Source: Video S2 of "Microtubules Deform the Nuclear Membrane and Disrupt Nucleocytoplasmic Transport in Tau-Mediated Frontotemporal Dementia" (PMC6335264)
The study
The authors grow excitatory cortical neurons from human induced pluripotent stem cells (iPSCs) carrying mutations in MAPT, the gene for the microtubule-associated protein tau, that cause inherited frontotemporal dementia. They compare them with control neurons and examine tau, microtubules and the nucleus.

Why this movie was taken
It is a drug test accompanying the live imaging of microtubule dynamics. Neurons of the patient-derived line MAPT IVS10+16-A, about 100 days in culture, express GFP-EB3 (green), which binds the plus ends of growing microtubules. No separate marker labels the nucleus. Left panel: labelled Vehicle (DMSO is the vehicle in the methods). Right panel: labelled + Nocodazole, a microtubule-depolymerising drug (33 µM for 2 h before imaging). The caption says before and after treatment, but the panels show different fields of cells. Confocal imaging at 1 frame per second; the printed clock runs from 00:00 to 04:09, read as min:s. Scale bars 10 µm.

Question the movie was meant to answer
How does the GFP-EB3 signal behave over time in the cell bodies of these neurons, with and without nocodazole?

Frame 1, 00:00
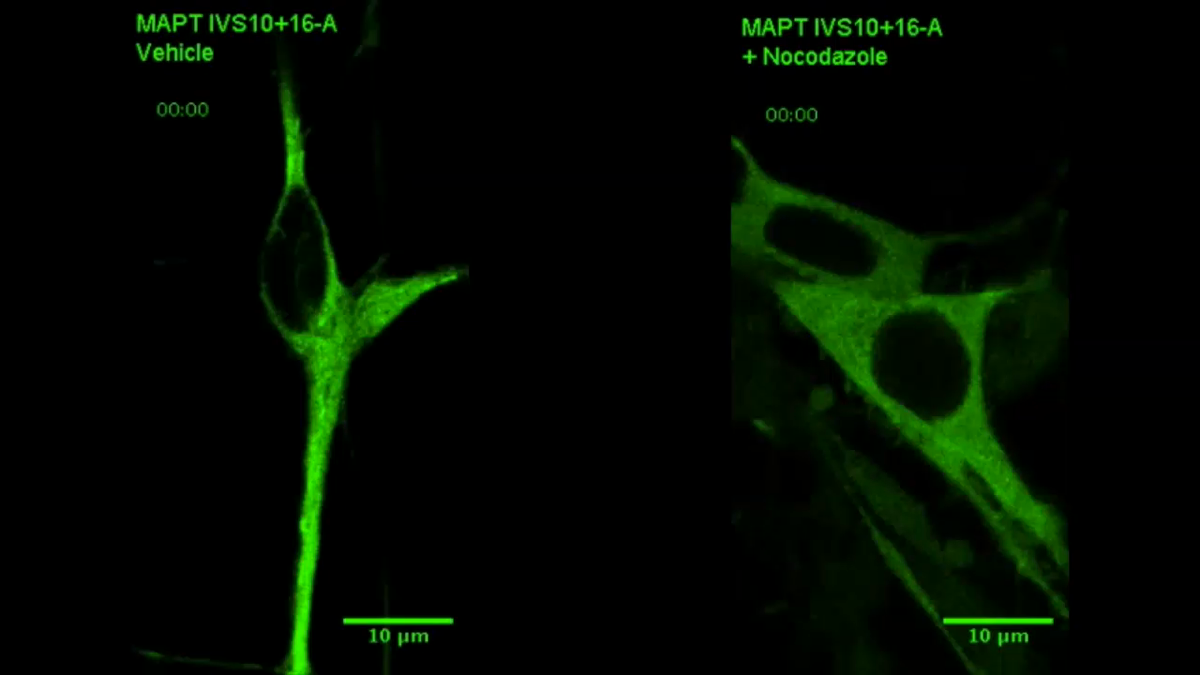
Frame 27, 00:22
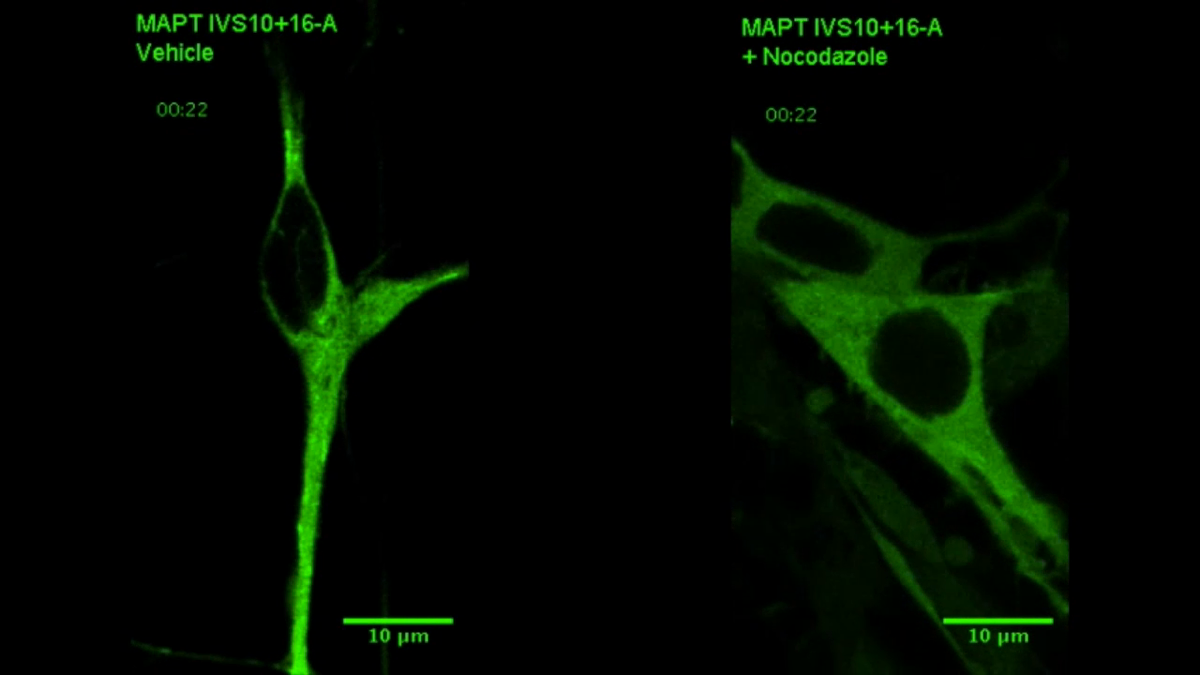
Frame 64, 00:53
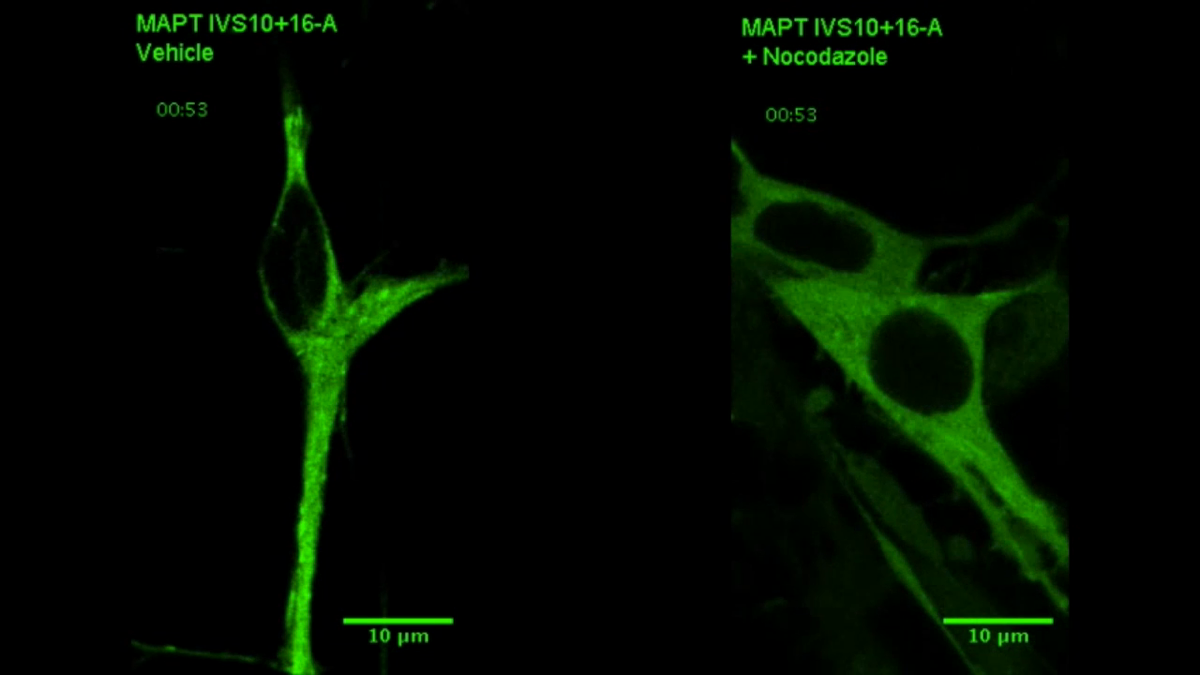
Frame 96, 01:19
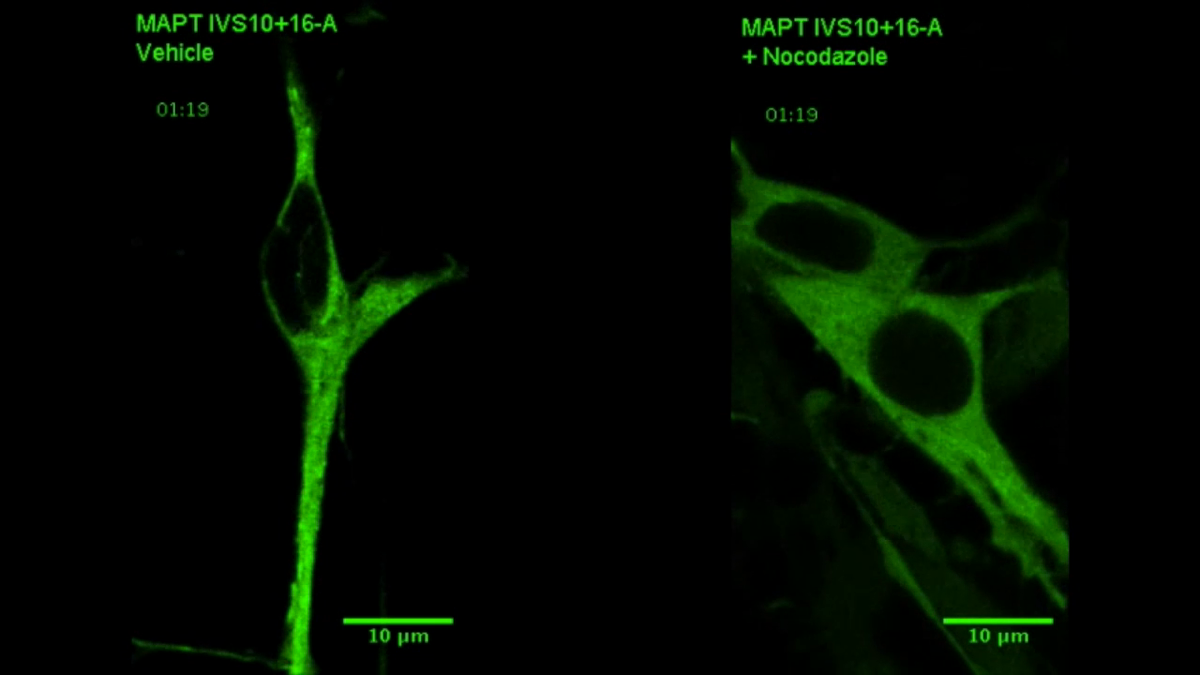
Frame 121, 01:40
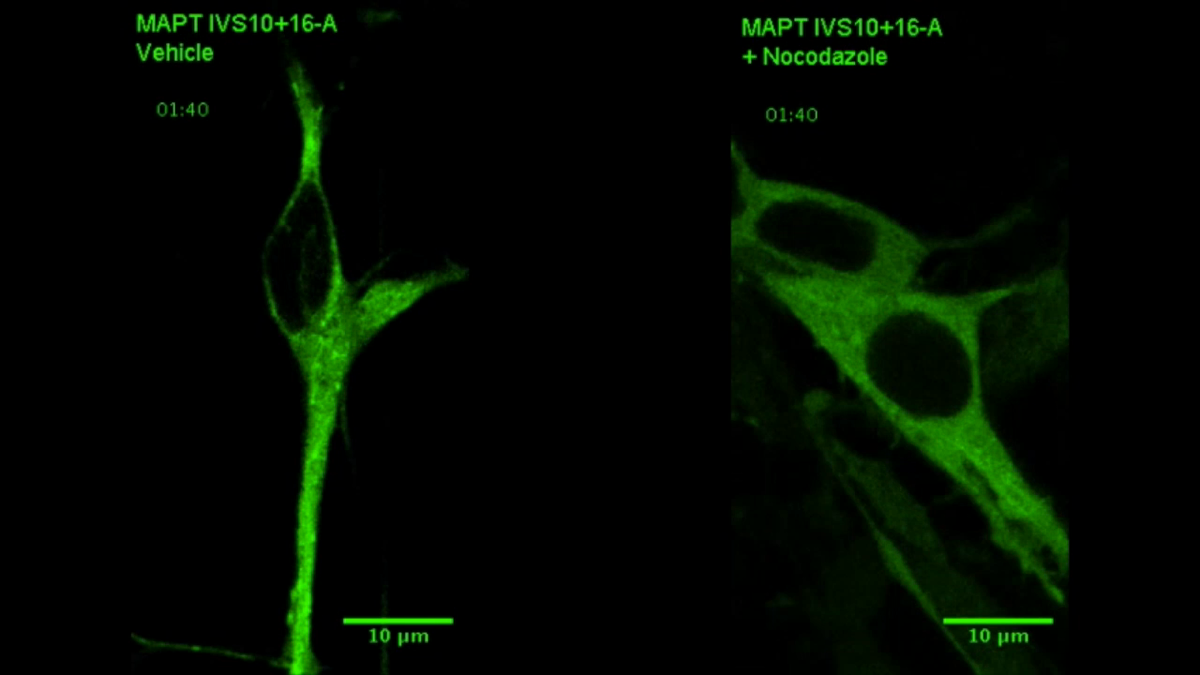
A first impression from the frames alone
The nuclear outline becomes more kinked at the notch: the rim above straightens and leans with the neck while the bulge below stays put. Seen: at 00:00 this side is a fairly smooth curve with a short spur inside it. By about 03:05–04:09 a nearly straight GFP-EB3 strip runs from the nuclear tip to the notch and ends in the spur. The bulge below sits outside that line, and its rim is faint. The notch has shifted roughly 1 µm toward the nuclear interior, while the widest part of the bulge has hardly moved. Inference: a microtubule bundle tethered in the neck may press a cleft into the envelope and leave a lobe outside it. The notes call the notch persistent and describe bending, but not this deepening shoulder. It would be a nuclear shape change in progress rather than a fixed fold. Tilt of the nucleus through the optical section could produce the same outline.

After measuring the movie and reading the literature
Nucleus leans with its neck; notch rides along
In one patient neuron (1 of 1 with this notch), the upper nucleus leans about 2 micrometres with the process above it over four minutes, carrying an existing notch along, while the bulge below becomes more angular in outline; whether the notch itself deepens depends on how it is measured.

This concerns one cell in one optical plane, with no nuclear marker. The decisive tests (3D lamin imaging, laser cutting, a second notched nucleus) cannot be run on these files.

The first reader saw the presumed nucleus of the vehicle-treated neuron become more kinked at a notch on its left side, and suggested that a microtubule bundle pressed a cleft into it.

Part of this is real. The process at the top of the nucleus swings toward the side-branch side by about 2 µm and the upper nucleus goes with it. The notch moves about 1.5 µm while the widest part of the bulge stays put. The line of brightest GFP becomes more S-shaped, from 0.30 to 0.66 µm, by a measure that pure horizontal shear cannot change.

The pressed cleft is not supported. The cell edge shows no sustained kink at the notch. Cleft depth falls with two brightness cut-offs and rises with a third, so its direction is undecided. The notch lands near where other landmarks predict, but only if the nuclear tip is among them, so this mainly says that the notch follows the neck. Meanwhile the rim over the bulge fades to about a quarter, which makes the strip and spur stand out.

The outline does become more angular, but lower down. At the widest point, some 4 µm below the notch, the angle rises by 9-31° in all 18 settings tried. A rigid in-plane rotation fits poorly, and one shear does not explain both flanks. Either the lobe deforms as the neck pulls, or the nucleus rolls through the section. The neck fades while the neurite does not, and one of two nuclei in the nocodazole panel changes its section area by 26%, so roll or focus remains a serious rival. Step-by-step coupling between neck and kink was not seen (r=0.14, with an unstable kink measure).

The paper argues that microtubules deform nuclei in these neurons, from fixed lamin staining and nocodazole rescue. It uses this movie for comet mobility; Figure S2B, apparently this cell, draws one static outline. None of five neurons in Video S1 shows a deepening shoulder by eye, though some outlines drift. Nuclear rotation in normal migrating neurons and tau-induced deformation within minutes (cited) are already known.

Verdict: the lean and growing angularity are seen in projection, in 1 of 1 such cell. The cause is untested. The likeliest account is a nucleus dragged by its moving process, possibly with some tilt, carrying an existing fold.

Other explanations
(1) Tilt, roll or focus shift of nucleus and neck through the optical section, about 0.3 alone and probably contributing. For: neck-top brightness 86 to 23, non-monotonic, with neurite stable; lobe rim fades selectively; fold changes appearance; a nocodazole nucleus changes section area by 26%, so large apparent shape change occurs after nocodazole. Against: notch, spur and fold stay traceable throughout. Untestable in one plane.
(2) Microtubule bundle pressing a deepening cleft (first reader), about 0.12. For: strip ends in the spur; ridge S-shape grows; cleft longer at the brightest cut. Against: cleft shorter at two other cuts, cell edge not steadily kinked, notch near bulk movement.
(3) Thinning of cytoplasm or EB3 over the lobe making the strip look kinked: about 0.5 as a contributor, rim 24 to 6; it cannot explain the lean.
(4) Stage drift or bleaching alone, under 0.02.

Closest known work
Nearest: PMC6335264 (source, opened in passages): same cells and microtubule-dependent nuclear deformation; what is left as new is only that in one living neuron the outline changes over 4 min together with movement of the neck. PMC13426208 (opened in passages): follow-up with GFP-EB3 movies and nuclear shape in MAPT neurons; passages read give tracks and fixed shape. PMC9901542 (opened in passages): tau, LINC and nuclear tension; cites work in which tau oligomers deform the neuronal nuclear envelope within minutes, so fast deformation is known. PMC11310688 (opened in passages): nuclei of migrating mouse granule neurons rotate through Nesprin-2 and motors, without tau mutation. PMC13102949, PMC6351838 (search summaries only): tau-induced nuclear invagination.

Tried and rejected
A free two-line break fit to the ridge was unstable (break rows 215-235; kink -5 to +10°) and is not used. First-maximum tracing jumped to the inner fold once the rim dimmed; replaced by path tracing. Edge deviation on 10-frame means was noisy (1.7-9.3 px) and showed NO trend (rho -0.08), against a growing outline kink; 30-frame means used instead, where threshold 6 failed in the last bin. Neck and ridge-kink changes between bins did not correlate (r=0.14, p=0.46), so no step-by-step coupling is shown, though that kink measure was the unstable one. A 13.4-15.8 px/µm scale was dropped for about 11. Memory failure in a check, redone in a check. The nuclear segmentation in a check failed for IVS10+16-A and was ragged in the controls; only the nocodazole nuclei are used. My first report said plainly that the cleft did not deepen; a check shows this depends on the threshold, so it is withdrawn as a firm statement.

